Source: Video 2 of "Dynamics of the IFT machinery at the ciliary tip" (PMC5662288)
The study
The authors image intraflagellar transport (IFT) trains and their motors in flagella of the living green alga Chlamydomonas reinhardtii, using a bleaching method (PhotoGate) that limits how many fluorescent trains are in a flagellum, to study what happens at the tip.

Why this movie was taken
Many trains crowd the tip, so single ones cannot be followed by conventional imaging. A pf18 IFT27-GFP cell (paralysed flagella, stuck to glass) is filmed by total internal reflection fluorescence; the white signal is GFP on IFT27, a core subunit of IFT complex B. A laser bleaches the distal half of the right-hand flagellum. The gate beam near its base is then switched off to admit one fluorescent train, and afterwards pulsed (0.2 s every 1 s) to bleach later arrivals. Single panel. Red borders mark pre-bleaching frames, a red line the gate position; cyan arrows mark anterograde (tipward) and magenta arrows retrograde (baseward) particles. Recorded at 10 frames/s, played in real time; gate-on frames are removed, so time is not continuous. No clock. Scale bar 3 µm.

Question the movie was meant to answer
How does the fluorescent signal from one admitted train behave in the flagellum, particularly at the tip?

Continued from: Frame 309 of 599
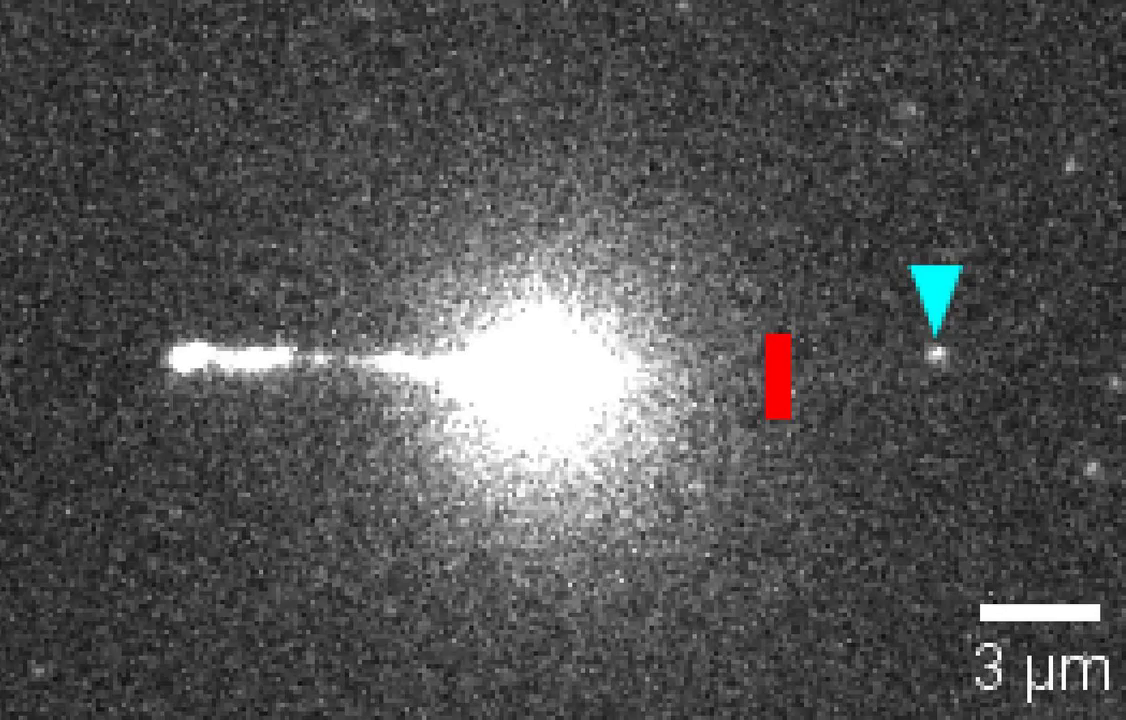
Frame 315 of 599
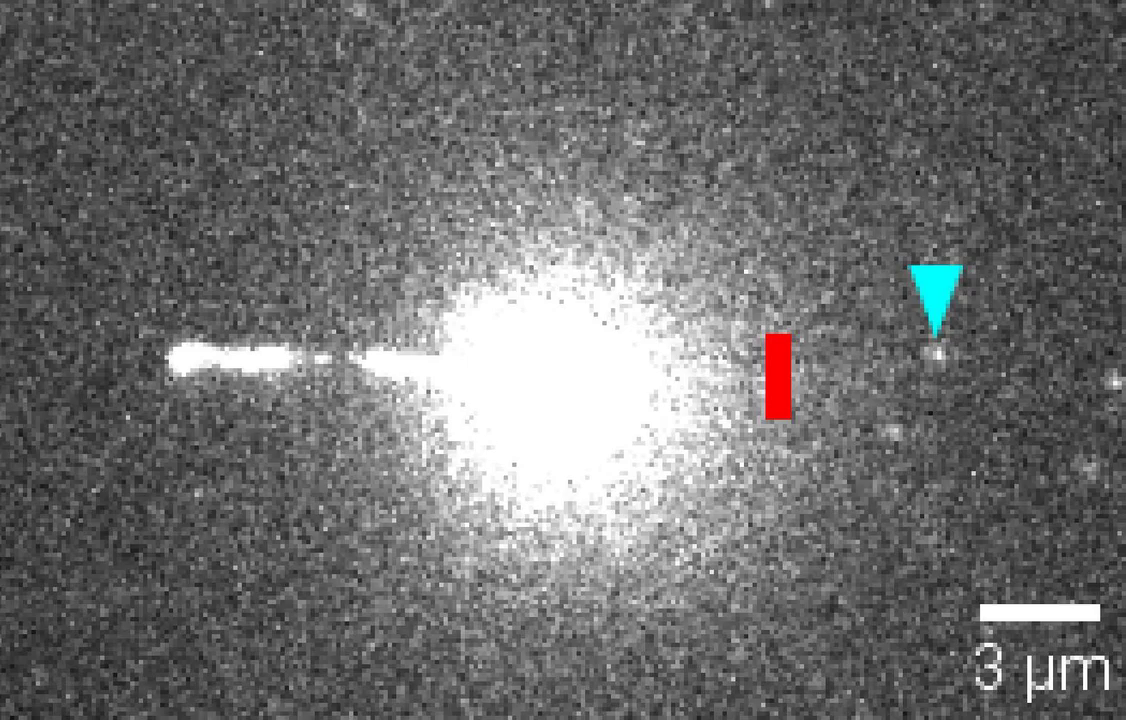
The admitted train's IFT-B remains parked at the right flagellar tip. Its IFT27-GFP is still a single compact spot in the same place, slightly fainter against a brighter background, and no labelled IFT-B has left it along the flagellum toward the base. A faint speck that appears nearby lies about 1.6 µm off the flagellar path, so it is not a returning piece of this train. The wait has lengthened by only 0.2 s, to about 1.6 s, consistent with remodelling before dynein-1b-driven return, although the motors themselves are unseen.

The glare around the cell body swells again, most simply from light scattered around a gate pulse rather than a rise in IFT27: the background has risen in this way once a second. The tip spot outlasts it, as expected if bleaching is confined to the gate. Any train entering the right flagellum would now be masked near the base.

In the left flagellum, the distal IFT-B stays merged with the tip label. Label near the base looks stronger, possibly from entering trains, but the added glare could produce the same effect.

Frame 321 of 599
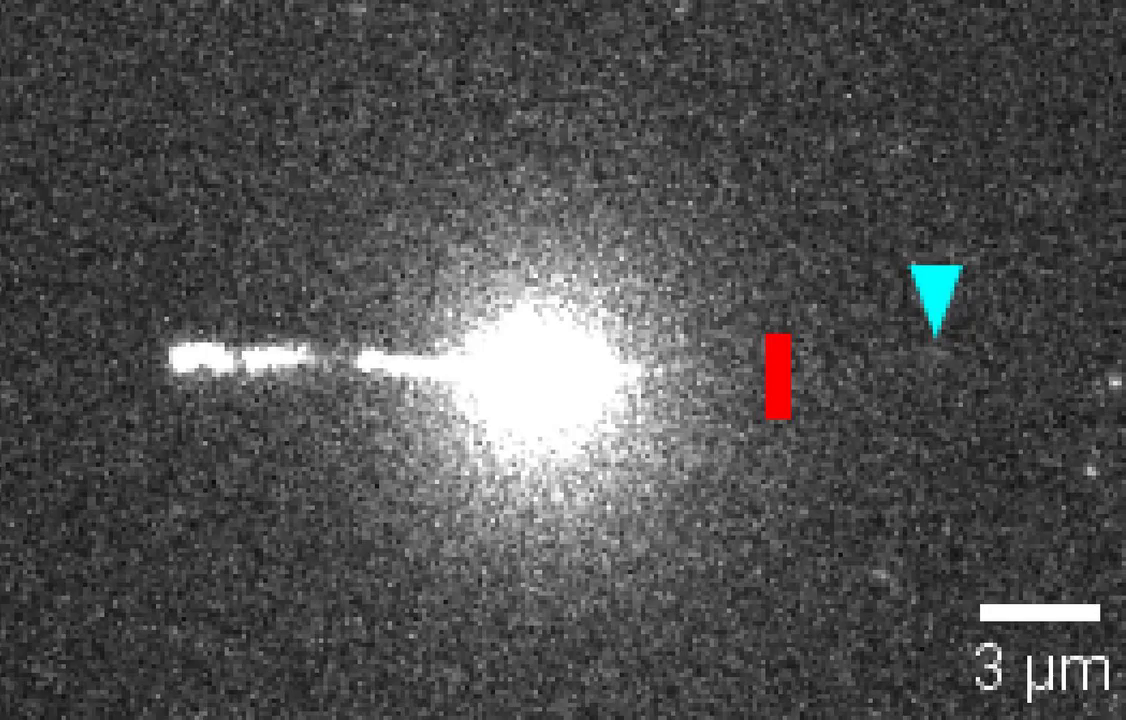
The admitted train's IFT-B has dropped out of sight at the right flagellar tip, but nothing shows that it has left. Its IFT27-GFP is at most barely above the noise, even though the background is darker than at frame 315, so glare is not hiding it. No labelled spot appears along the visible flagellum toward the base, and the authors' marker has not moved. Since this spot has faded and recovered in place before, GFP blinking or slight lift from the glass is likeliest; permanent bleaching or the train coming apart would show as no recovery.

The glare around the cell body shrinks again, fitting a passing gate pulse. A small bulge at the cell margin facing the right flagellum may be IFT-B near its base.

In the left flagellum, the strong label near the base persists without that glare, so it is real IFT-B, probably entering trains. The merged distal label has separated into a tip pool and a cluster whose rear edge lies about 0.5 µm closer to the base, possibly IFT-B starting back.

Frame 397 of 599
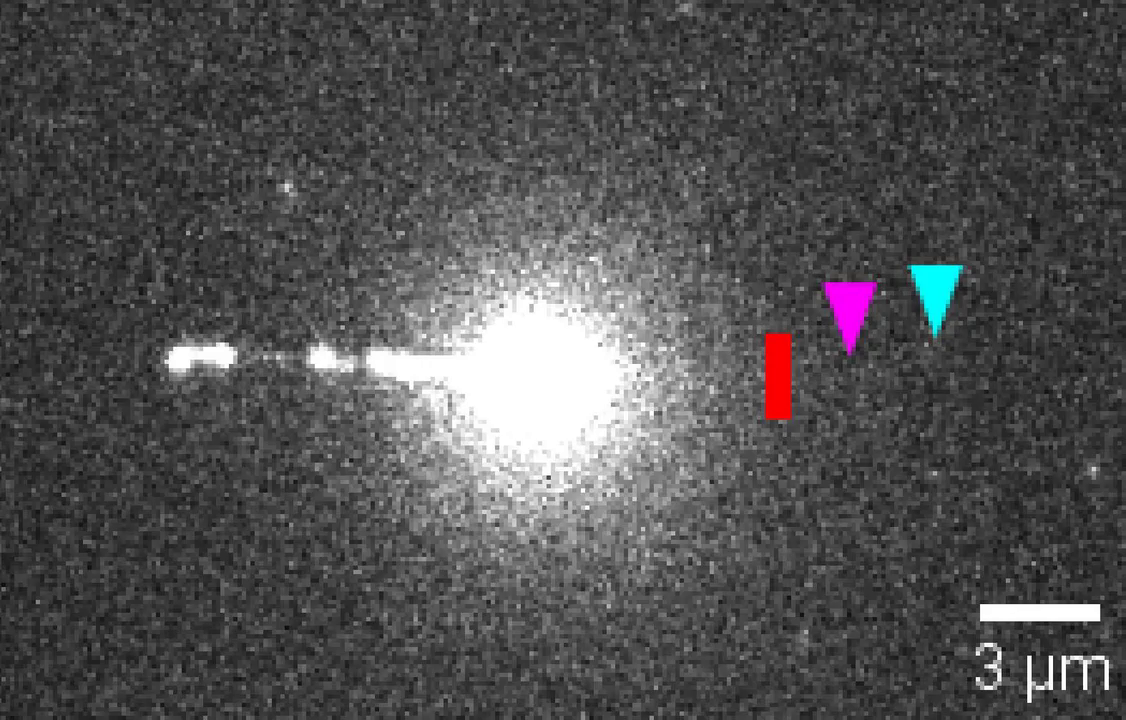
Part of the admitted train's IFT-B has probably turned around and begun its return, most likely hauled by dynein-1b. The IFT27-GFP spot recovers at the right tip by frame 334, so the fading at frame 321 was not permanent bleaching. The authors' retrograde marker appears just short of the tip at frame 351, about 2.8 s after arrival, and moves about 1.9 µm toward the base by frame 397. The label at frames 363–366 still lies within about 0.4 µm of the tip, behind the marker, so departure may be slightly later. By frame 390 a compact spot is clear under the marker, about 1.4 µm from the tip, so the return does not rest on their tracking alone. It dims again by 397.

While that spot is out along the flagellum, a faint patch remains at the tip, as it did at frame 372. This suggests the train has split, some IFT-B leaving while some waits, though the patch is close to noise.

At the base, IFT-B emerges from about frame 351, advances roughly 0.7 µm tipward at about 1.5 µm/s, and is lost in the gate-pulse image at frame 375. It is probably a new train bleached as it entered, though glare could hide it. The left flagellum's clusters keep redistributing.

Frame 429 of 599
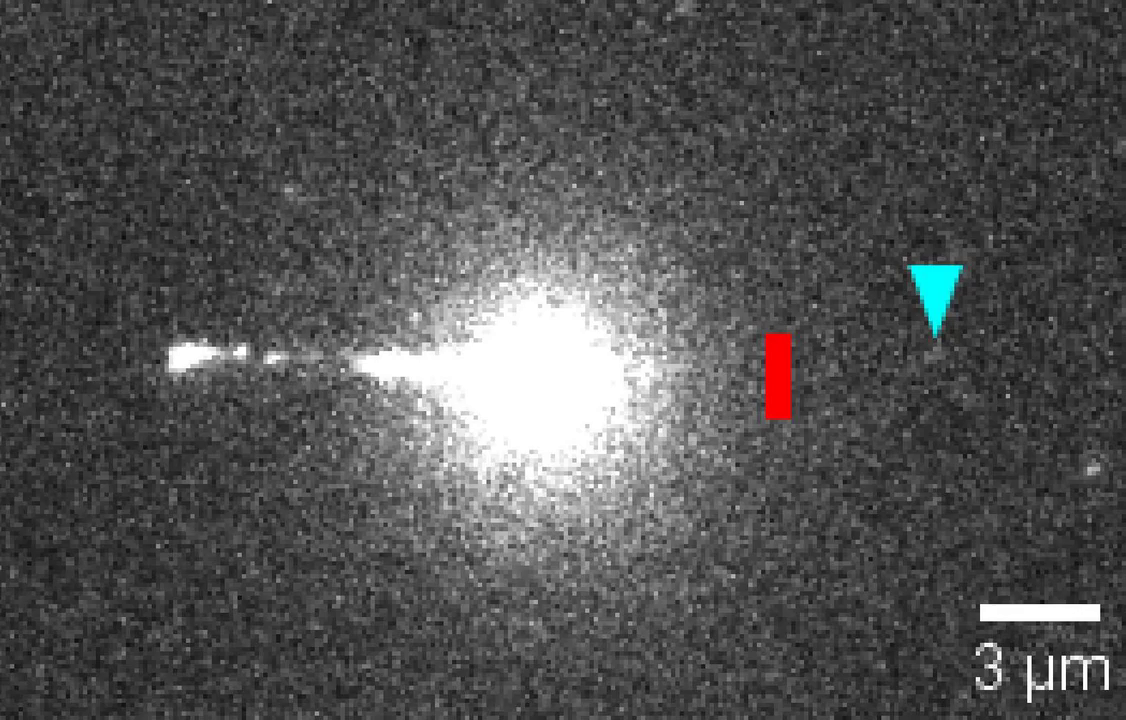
Part of the admitted train's IFT-B is travelling back toward the cell body, most likely hauled by dynein-1b. A compact IFT27-GFP spot reappears under the authors' retrograde marker at frame 405 and moves about 0.7 µm baseward by frame 420. Taken from frame 390, where it was last clear, it has covered about 1.7 µm in 1 s. That is faster than this train's outward ~1.4 µm/s, as expected of retrograde IFT. Its absence in between probably reflects a few GFPs blinking or lying farther from the glass. The spot weakens at frame 423 and is lost by 426, just distal to the gate. No gate-pulse glare accompanies the loss, so blinking or the gate marker is the likelier cause, and I cannot say whether it reached the base.

The authors still mark IFT-B at the tip, and a faint patch lies there at frame 429. This supports the train having split, with some material waiting longer, though the patch is close to noise.

In the left flagellum, the mid-length cluster loses its distinct form near the basal label, possibly moving baseward. A small spot behind the bright tip starts moving toward the base after about frame 414, probably a retrograde train. IFT continues there.

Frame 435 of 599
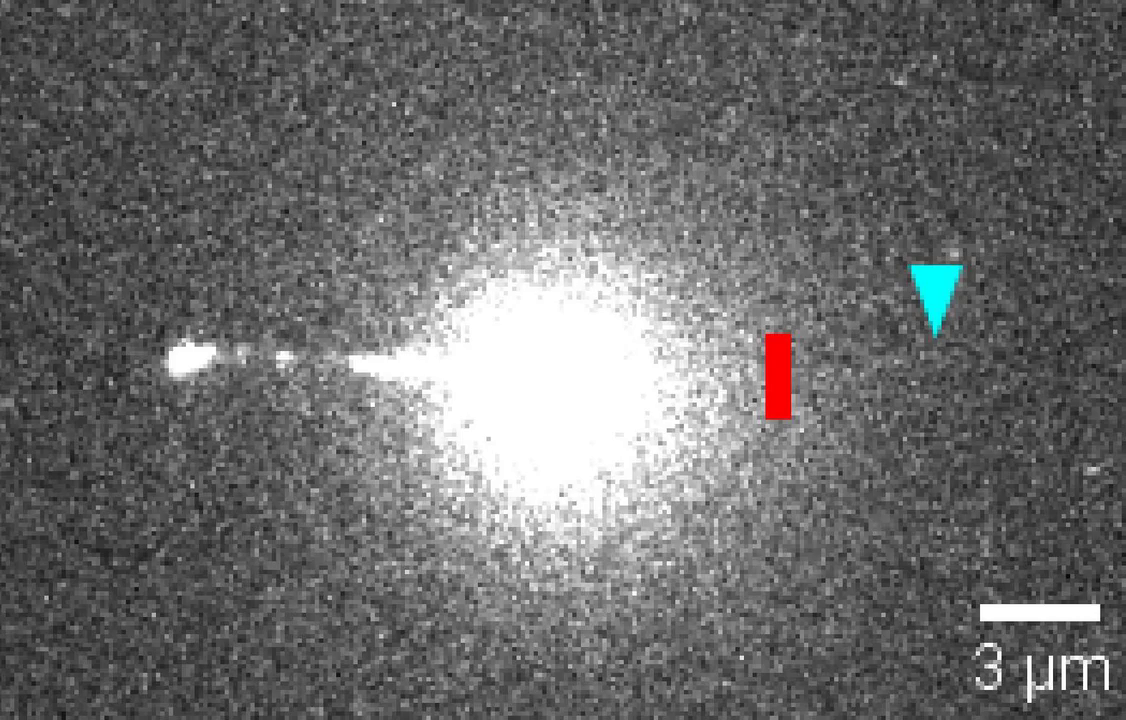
The right flagellum shows no resolvable IFT-B at this moment, so the fate of the returning fraction stays open. No compact spot has emerged on the cell side of the gate. The glare around the cell body has swollen again, consistent with another gate pulse, and now covers much of that stretch. The returning train was either bleached at the gate or is simply too dim to see against this background.

The faint tip patch that supported a split train is also no longer distinguishable, although the authors' marker stays in place. With the background raised, so weak a signal could be masked, and this spot has faded and recovered before, so its loss is not evidence that the waiting IFT-B has left.

In the left flagellum, a small IFT-B spot behind the tip lies about 0.25 µm closer to the base, possibly a retrograde particle, while another nearer the tip fades. The tip label becomes more compact but stays bright, so its IFT-B pool persists.

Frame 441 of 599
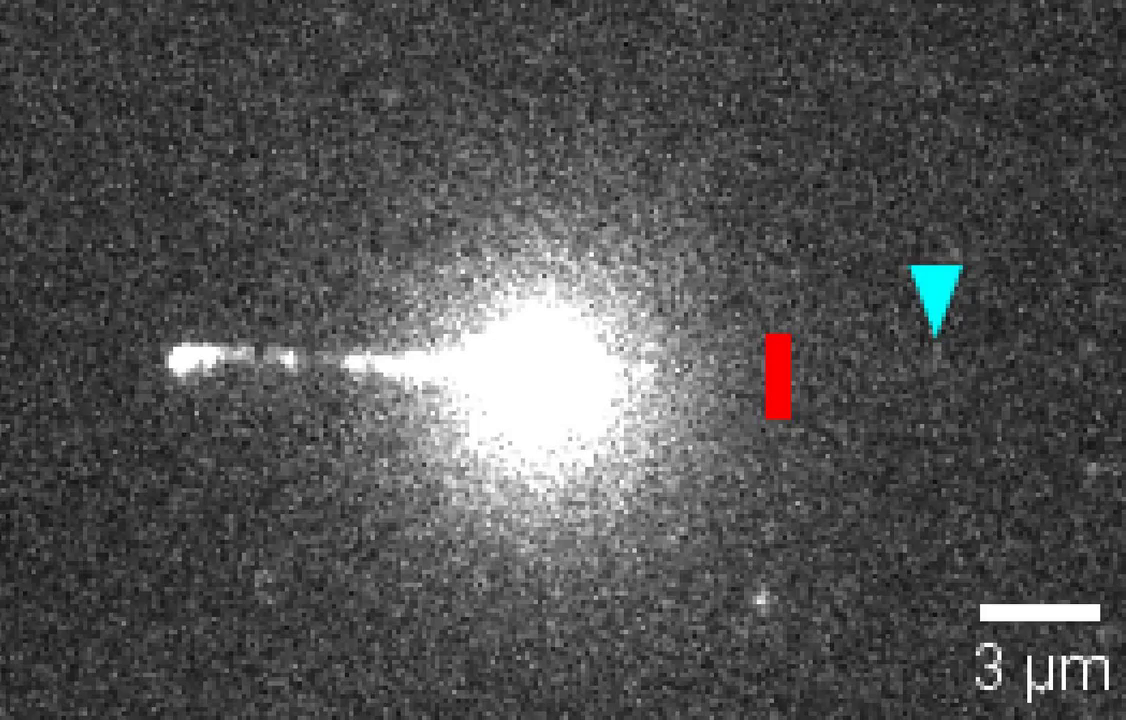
The returning IFT-B in the right flagellum has probably been bleached at the gate. At its earlier ~1.7 µm/s, or slightly slower, the train would have been at the gate when the pulse came around frame 435. The glare has now shrunk, exposing the stretch on the cell side of the gate, and no spot appears there. The train should only just be emerging from behind the gate marker, however, so its absence is weak evidence, and blinking of its few GFPs remains possible. Dynein-1b probably still carries the material home, unlabelled.

The fraction thought to be waiting at the tip is not convincingly visible either, with at most a trace under the authors' unmoved marker. Masking by glare, my explanation at frame 435, therefore weakens, leaving blinking, lift from the glass, bleaching or departure. A small bulge at the cell margin facing this flagellum may be IFT-B near its base.

In the left flagellum, the small spot behind the tip has moved another ~0.2 µm toward the base, continuing as a probable retrograde train. Faint label reaches back from the tip behind it; IFT-B may be leaving the pool, or arriving material may be merging with it, and the crowded tip hides which.

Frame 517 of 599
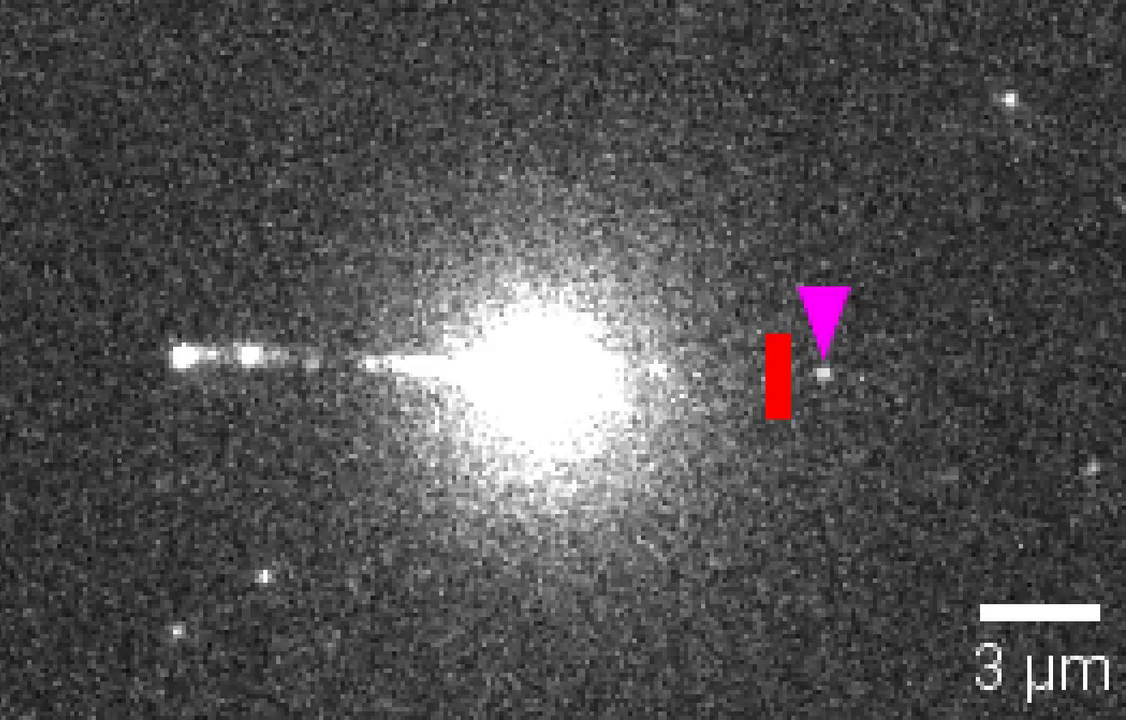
The rest of the admitted train's IFT-B has now left the right flagellar tip, most likely hauled by dynein-1b. A compact IFT27-GFP spot returns at the tip by frame 466, so its absence at frame 441 was blinking or lift from the glass, not bleaching or departure. With the authors' retrograde marker, it leaves after about frame 471, some 6.8 s after arrival, and moves about 2.7 µm baseward to just distal to the gate by frame 517. It fades around frame 492, then recovers farther along. Its ~1.8 µm/s matches the first returning fraction.

One fluorescent train has therefore probably yielded two returns, leaving a little under 4 s apart. I saw no second labelled train pass the gate, so the simplest explanation is that IFT-B splits at the tip and its parts board different retrograde trains. The motors themselves are unseen.

In the left flagellum, an inbound spot from behind the tip meets an outbound one from the base at mid-length around frames 459–465. Spots then continue both ways at about 1 µm/s, most simply two trains passing on separate tracks. In other work, anterograde and retrograde trains use different tubules of each doublet (PMC11770126).

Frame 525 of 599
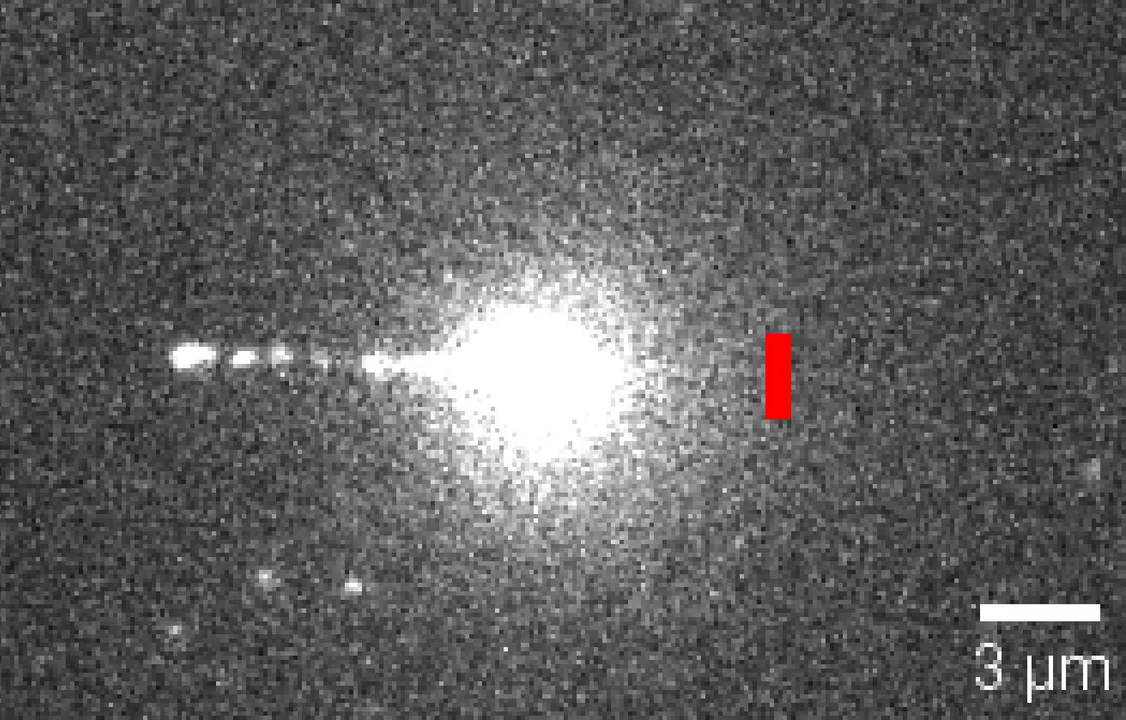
The second returning fraction of the admitted train's IFT-B has reached the gate and lost its signal, so the right flagellum now shows no labelled IFT-B. Its IFT27-GFP is barely visible by frame 520, a little closer to the base and still just distal to the gate, and is gone at frame 525. The background rises at the same time, which fits a gate pulse bleaching it, perhaps by the beam's outer edge. Blinking remains possible, because this spot has faded and recovered before. Dynein-1b probably carries the material home unseen. The authors' marker also ends here, and the tip looks empty, consistent with both parts of the train having left.

At the right flagellar base, a small spot of IFT-B barely moves before becoming indistinct in the glare, so it is not clearly a new train.

In the left flagellum, the bright cluster behind the tip gives way to two weaker spots, one on its tipward and one on its baseward side, and the tip label extends baseward. The outbound train tracked from mid-length had just reached this place as another spot approached from the tip. The cluster was therefore probably two trains overlapping as they passed, now separating, rather than one train dividing.

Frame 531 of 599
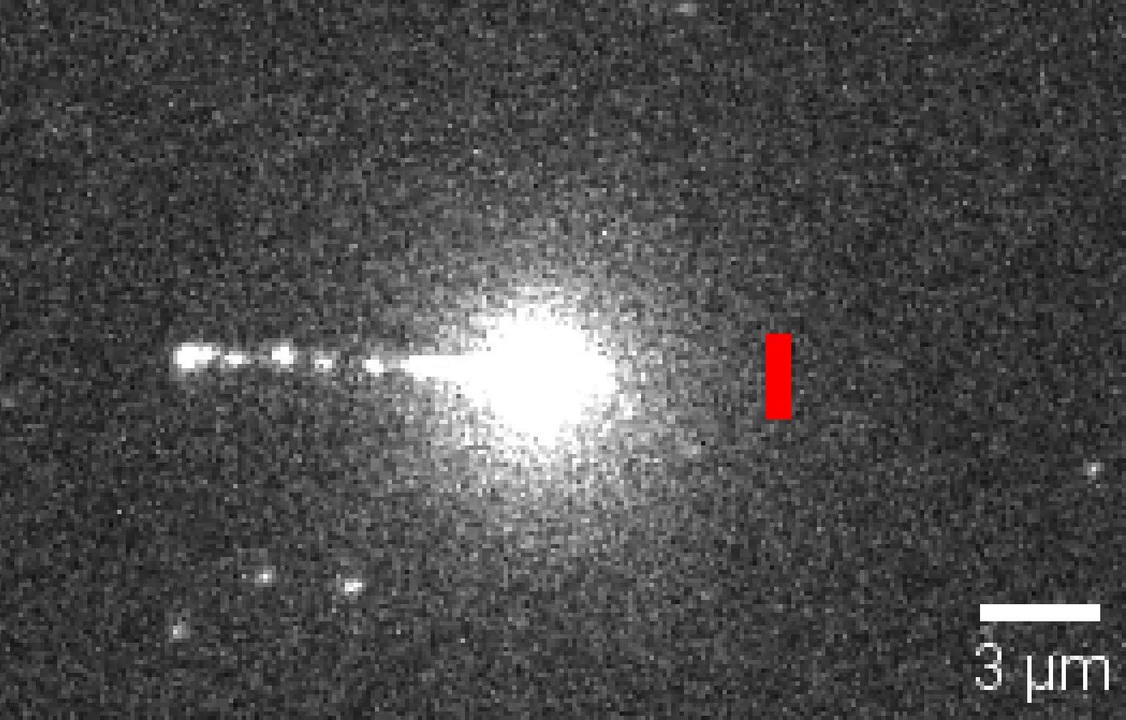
The right flagellum still shows no labelled IFT-B now that the glare around the cell has shrunk, which favours bleaching over masking as the end of the second returning fraction's signal. No IFT27-GFP spot shows on either side of the gate, although 0.2 s is short enough for blinking, or the gate marker itself, to hide so weak a particle. The tip is dark too, so nothing suggests a third part of the admitted train was left waiting. The small basal spot seen earlier has not emerged as a train; only a slight bulge remains at the cell margin.

In the left flagellum, the spot nearest the tip label dims and lies about 0.25 µm closer to the tip, continuing the outbound path followed up to the crossing at about 1.1 µm/s. It is probably an anterograde train about to join the pool. The two spots behind it brighten almost in place, so blinking or changing distance from the glass could explain them as well as added IFT-B.

